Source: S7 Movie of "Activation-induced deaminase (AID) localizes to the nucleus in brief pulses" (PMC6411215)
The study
Activation-induced deaminase (AID) is a DNA-mutating enzyme that acts on genes in the nucleus. The authors film single living human cells expressing fluorescently tagged AID, normal or mutant, to follow where the protein is over time and what regulates its location.

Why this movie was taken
It is one of two movies of cells expressing AID H56A-mCherry, a version with a mutated active-site histidine that impairs deaminase activity. It is to be compared with movies of wild-type AID-mCherry. The cells are HT1080 (human fibrosarcoma) transfectants, attached to a glass-bottom dish and proliferating asynchronously, with no drug treatment described. Single panel, one channel: red is AID H56A-mCherry; there is no separate nuclear marker. DeltaVision microscope, 37°C, 5% CO2. One frame every 10 min for 24 h (caption: 144 frames; the file has 145). No clock is printed. Scale bar 90 µm.

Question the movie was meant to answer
How is catalytically impaired AID distributed between nucleus and cytoplasm in individual cells over a day, does this change with time, and does its behaviour depend on AID's enzyme activity?

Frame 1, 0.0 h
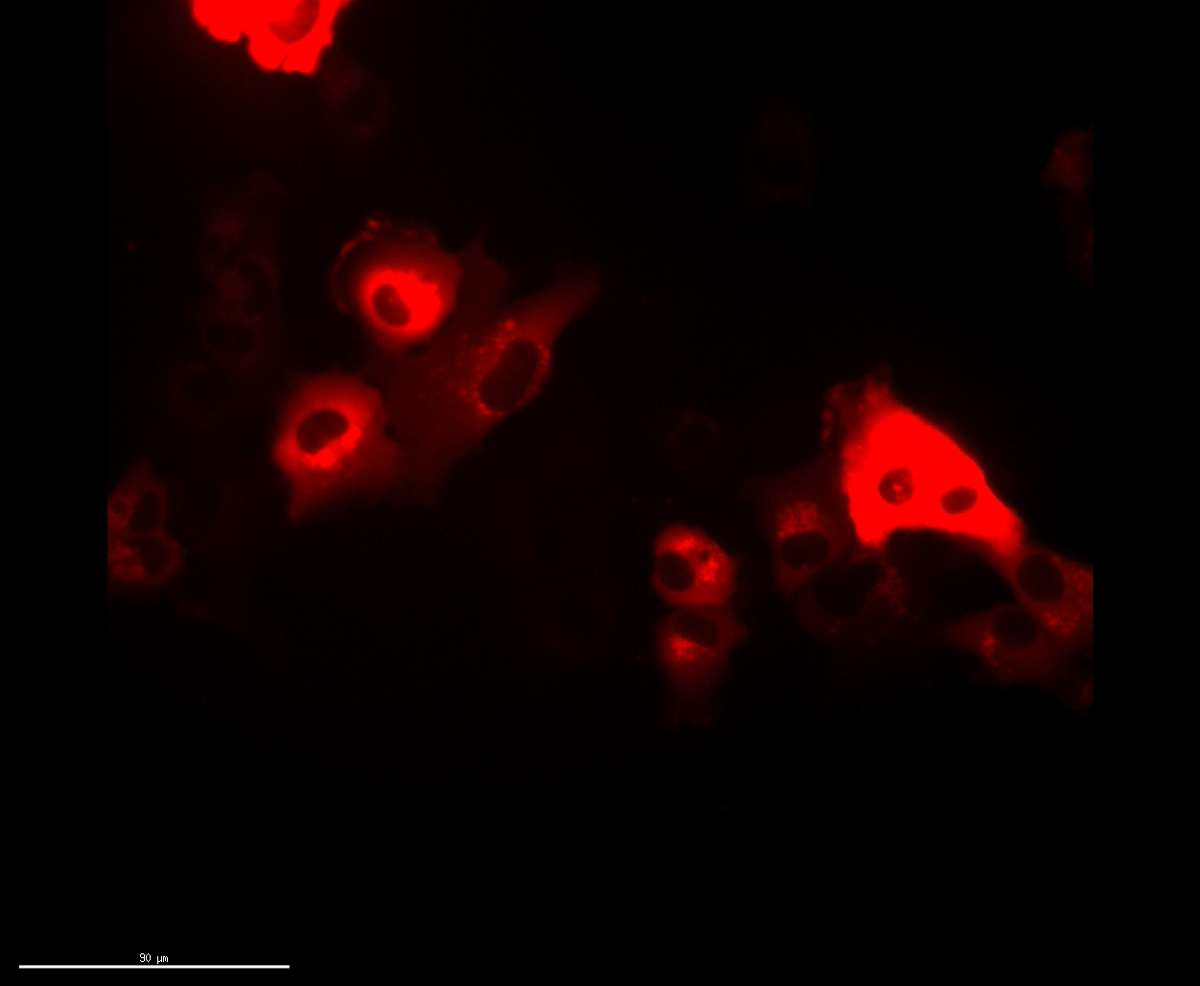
AID deaminates cytosine in DNA, so access to the nucleus is a control point for its mutagenic activity. Other work shows that AID shuttles: an N-terminal signal and active import carry it in, a C-terminal export signal recognised by CRM1 carries it out, cytoplasmic retention holds much of it back, and nuclear AID is destabilised by proteasomal degradation. A steady-state image therefore shows the balance of these processes, not an absence of import. H56 helps hold the catalytic zinc, so H56A asks whether that balance, or any shift in it over the day, needs deaminase activity.

At the start, AID H56A-mCherry is predominantly cytoplasmic: nuclei stand out as dark ovals in every clearly readable cell, from dim to very bright, so exclusion holds across widely different expression levels. The brightest cytoplasm is saturated and holds two nuclei, either one binucleate cell or two touching cells. One of these nuclei contains small bright foci, possibly nucleolar AID, though cytoplasm above or below could add signal. Several cells also have juxtanuclear puncta, perhaps lysosomes where acid- and protease-resistant mCherry accumulates, so that signal may not all be intact AID. Cell-cycle stage cannot be read from this single frame.

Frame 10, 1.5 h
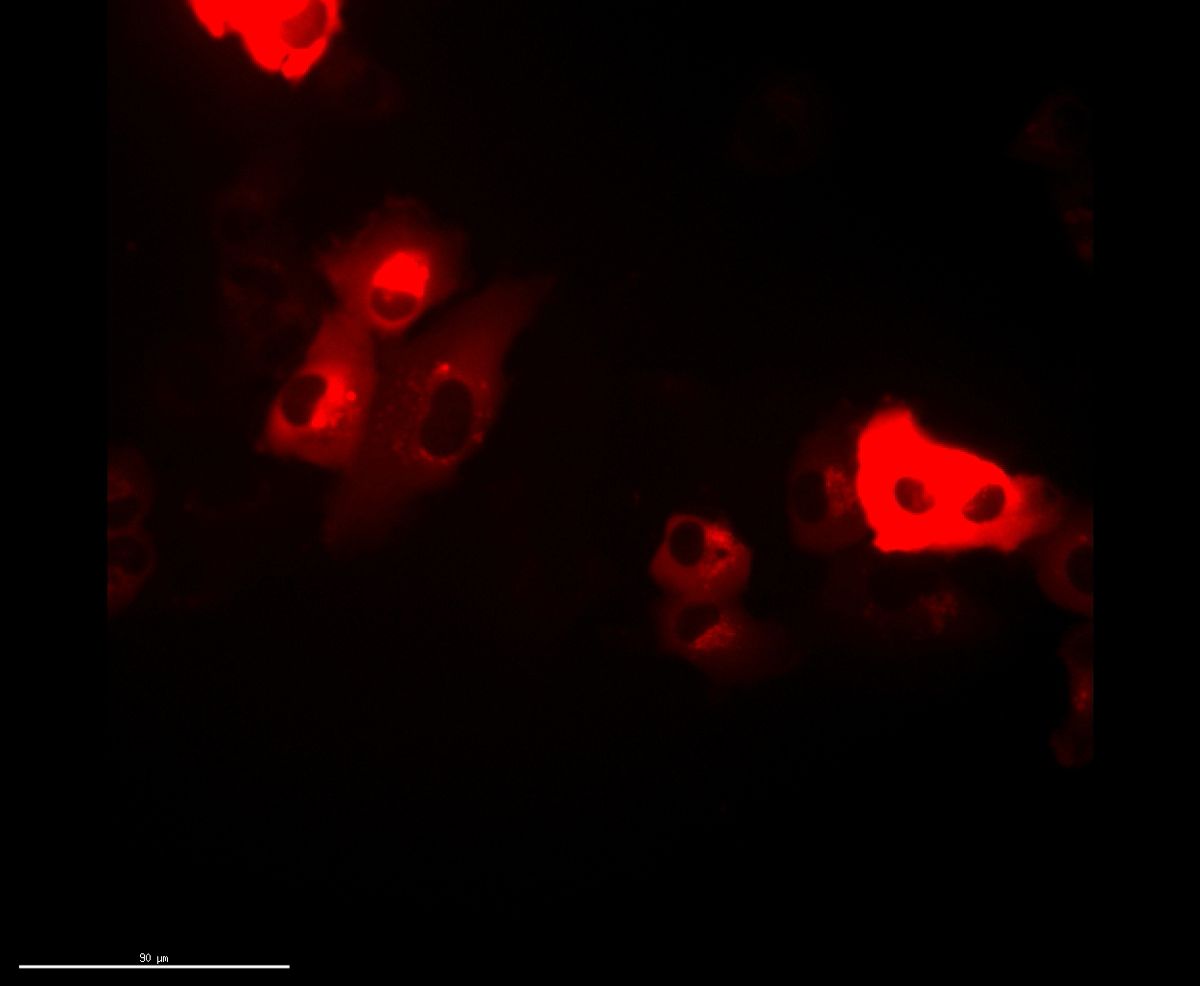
Over 1.5 h the balance continues to favour cytoplasmic AID H56A: nuclei remain dark in the readable cells while the cells migrate and reshape, and no cell shows a sustained rise in nuclear signal. Since AID is known to shuttle, this probably reflects export and retention keeping pace with import, which would mean catalytic activity is not needed for exclusion, at least over this short window.

The brightest cytoplasm retracts and reshapes as a single unit, with its two nuclei travelling together, which favours a binucleate cell without excluding two tightly joined ones. Its intranuclear spot shifts from central to the nuclear edge, so either a nucleolus has moved with nuclear rotation or overlying cytoplasm is contributing.

In the uppermost of the three clustered cells, the perinuclear AID pool gradually becomes a cap on one side of the nucleus. Cytoplasm thickening there as the cell repolarises probably explains this better than new synthesis. Juxtanuclear puncta persist, and no readable cell rounds up and divides.

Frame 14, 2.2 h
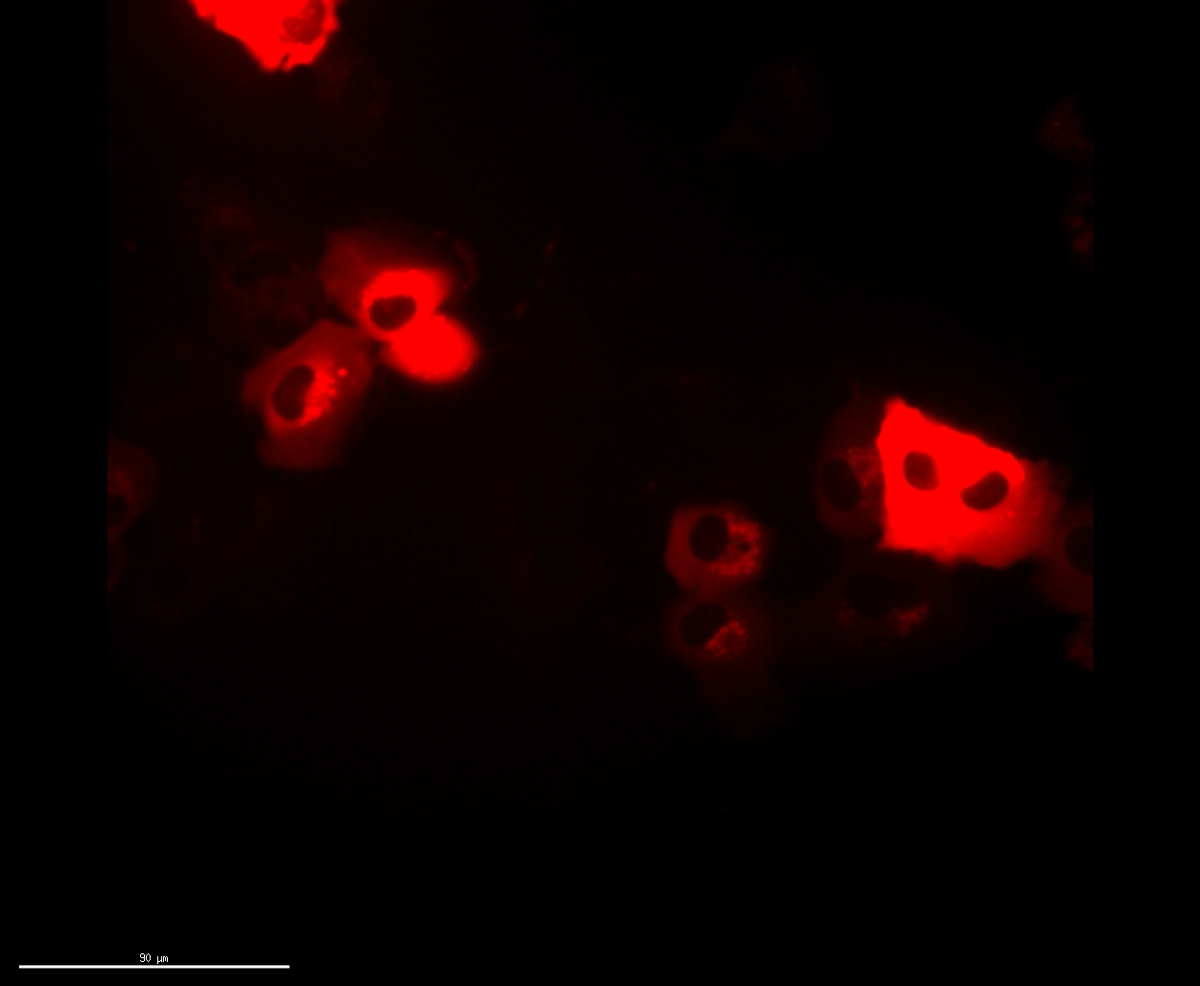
The large, flat cell of the cluster has rounded up, probably to enter mitosis. It is still spread with a dark nucleus at 1.7 h, but by 1.8 h it has pulled in its edges and the nuclear exclusion is largely lost, leaving a mottled centre ringed by puncta. By 2.2 h it is a compact, saturated ball, with thin remnants, probably retraction fibres, left where its margin had been.

If this is mitosis, nuclear envelope breakdown would let AID H56A mix through the cell without any change in import or export. Cytoplasm above and below the nucleus could also mask it, and the brightening probably reflects a thicker cell more than new protein. No division is visible yet, so detachment or early death remains possible.

The neighbour's one-sided AID cap now extends around most of its nucleus, which stays dark, consistent with cytoplasm redistributing. The other readable interphase-like cells also keep AID H56A out, so the loss is confined to the rounding cell.

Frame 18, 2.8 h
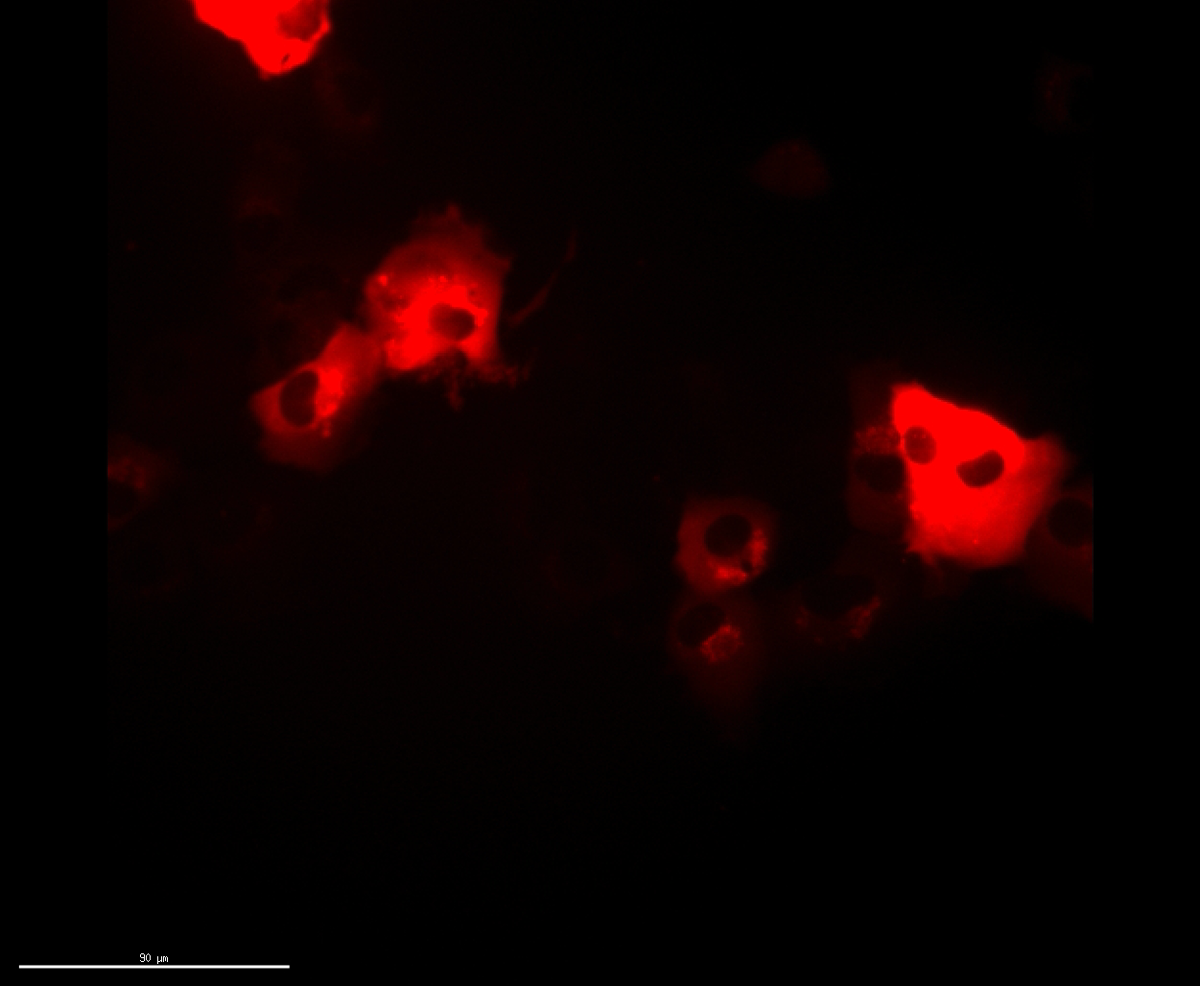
The rounded cell has left its ball stage, probably by finishing mitosis and respreading. It stays compact through 2.5 h. By 2.7 h a dark gap and separate bright lobes replace the ball, and by 2.8 h the area is a flatter, ragged-edged mass with puncta and at least one dark nucleus. About 40 to 50 min of rounding fits mitosis and makes death or detachment less likely. Overlap with the neighbour still hides the daughters, so division is not proven.

If that dark nucleus belongs to a daughter, AID H56A was cleared or kept out within tens of minutes of exit, which would mean re-exclusion does not need deaminase activity. It could equally be the neighbour's displaced nucleus.

A faint, isolated cell also contracts abruptly between 2.5 and 2.7 h and loses its visible nuclear void, perhaps rounding for mitosis, though thicker cytoplasm could mask the nucleus. The binucleate-looking cell and other readable cells stay nuclear-dark.

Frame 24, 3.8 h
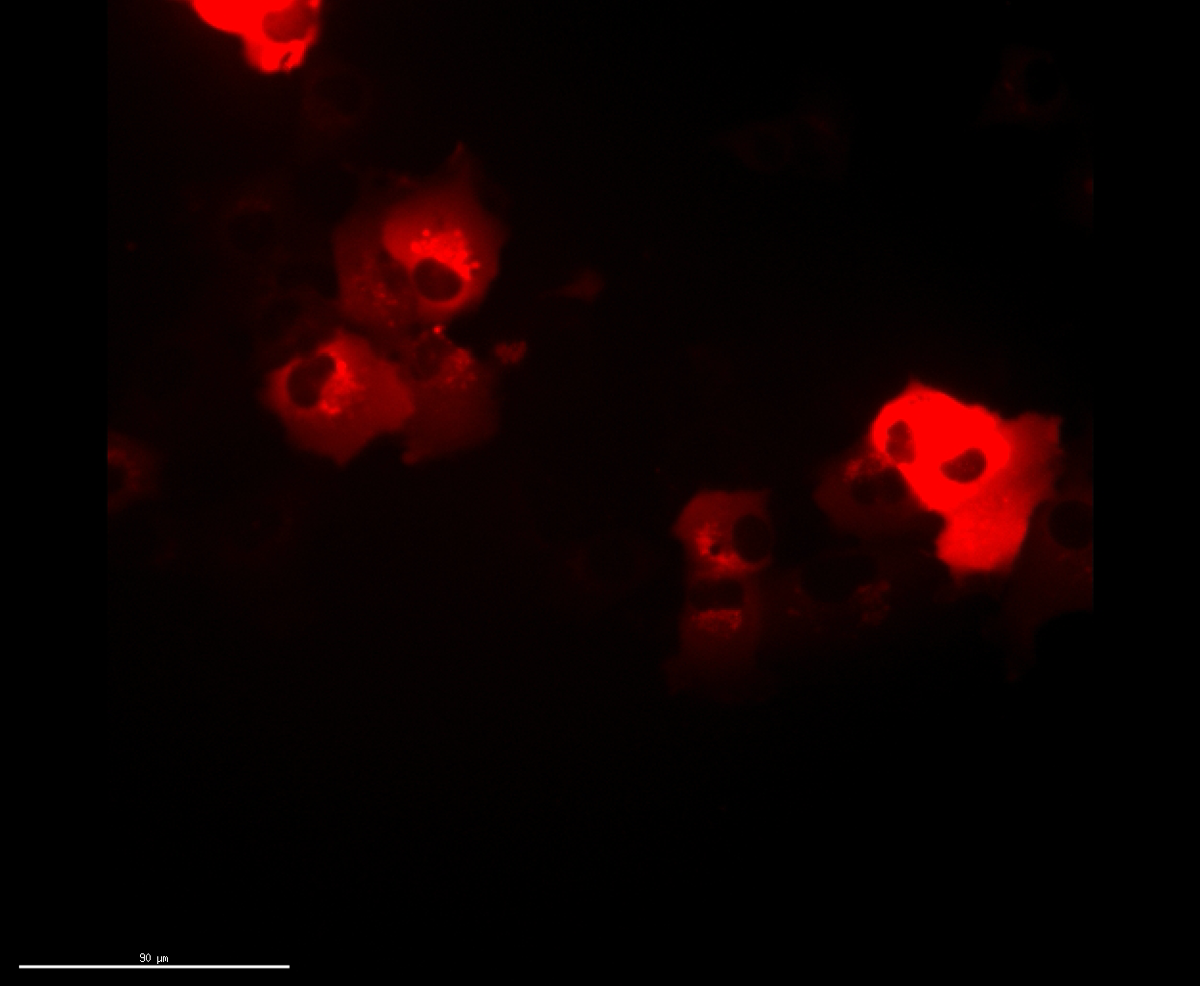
The rounded cell had divided, and its daughters now rebuild AID H56A exclusion as they respread. Two dim territories separate from the brighter neighbour by 3.0 to 3.2 h, one beside it and one below. Each contains dark voids by 3.2 h, about 30 min after the ball broke up, so exclusion returns with early G1 spreading and apparently without needing deaminase activity. The void seen at 2.8 h was most likely the neighbour's nucleus, since it stays within that bright cell. Mitotic mixing would leave AID in the reforming nuclei unless chromatin displaced it before the envelope closed; export or nuclear degradation could clear any remainder, but this movie cannot separate these routes. The upper daughter shows two voids for a time, perhaps a lobed nucleus or a vacuole. Both daughters dim as they flatten, supporting thickness as the cause of the earlier brightening.

The faint contracted cell also splits into two by 3.2 h, supporting mitosis, though its daughter nuclei are barely readable. The very bright cell's nuclei remain mostly dark, one increasingly mottled, possibly from overlying cytoplasm.

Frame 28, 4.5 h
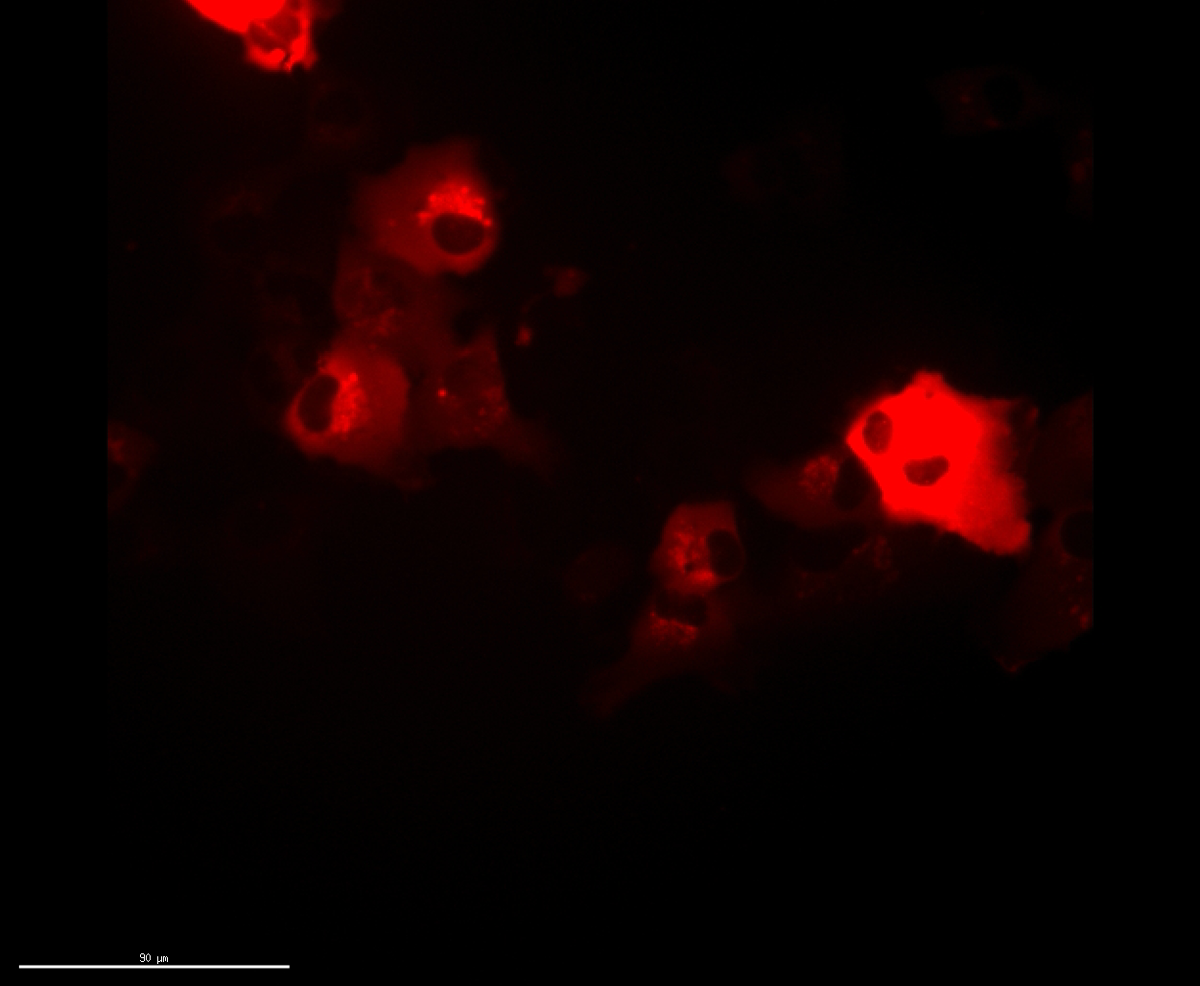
AID H56A-mCherry remains cytoplasmic in the readable interphase cells as they move, so import still does not outpace export, retention and nuclear turnover. No cell rounds up in this interval. In the brightest cell, both nuclei stay dark and travel together while its lower lobe broadens into a wide lamella. The mottled nucleus noted earlier becomes a cleaner dark oval rather than filling in, which favours overlying cytoplasm or nuclear reorientation over progressive AID accumulation.

The bright neighbour migrates away from the upper daughter and exposes it. Both daughters remain dim, with scattered puncta and only weakly outlined nuclei by 4.5 h. The lower daughter's nucleus was clearer at 4.3 h, so flattening or overlap probably explains the lost contrast better than nuclear entry, although a small nuclear pool cannot be excluded.

In the vertically arranged pair, the lower cell draws its broad margin into a long protrusion as it polarises. Its puncta stay clustered beside a dark nucleus, so migration reshapes the cytoplasmic pool without abolishing exclusion.

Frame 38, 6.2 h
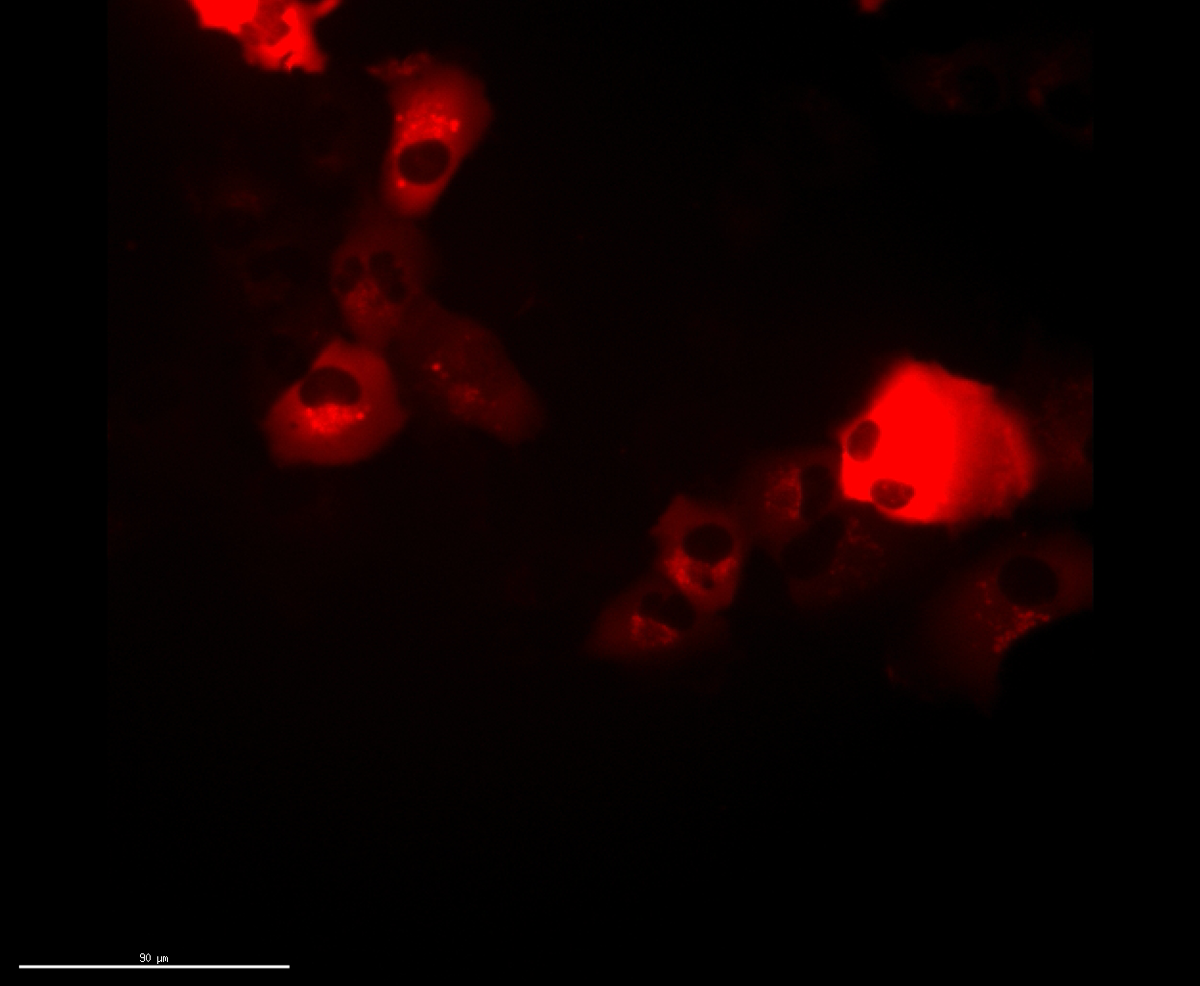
The lower daughter briefly loses AID H56A-mCherry exclusion about 3.5 h after division, the first candidate for nuclear entry in a cell that is not dividing. Its nucleus is sharply dark from 5.7 to 6.0 h, at about 0.55 of the cytoplasmic level, then at 6.2 h reaches about 0.9, its own signal doubling within 10 min. The cell stays spread with nearly unchanged area and total fluorescence, and neighbouring nuclei in the same frame stay dark, so neither new synthesis nor a general focus shift explains it well. A transient imbalance of import over export, or a leak in the nuclear envelope, could admit AID; a local change in cytoplasm over the nucleus remains possible. Its end is not yet seen.

Its sister contracts as neighbours move away, and from 5.7 h shows a ring of about five small, separate voids. That weakens the idea of a passing vacuole and favours a strongly lobed or micronucleated nucleus, perhaps from faulty chromosome segregation, though there is no DNA marker.

The other readable cells keep dark nuclei while they move. The uppermost clustered cell elongates and migrates away from the daughters, its puncta ahead of the nucleus. The brightest cell spreads a broad lamella with both nuclei at the opposite edge. No cell visibly divides.

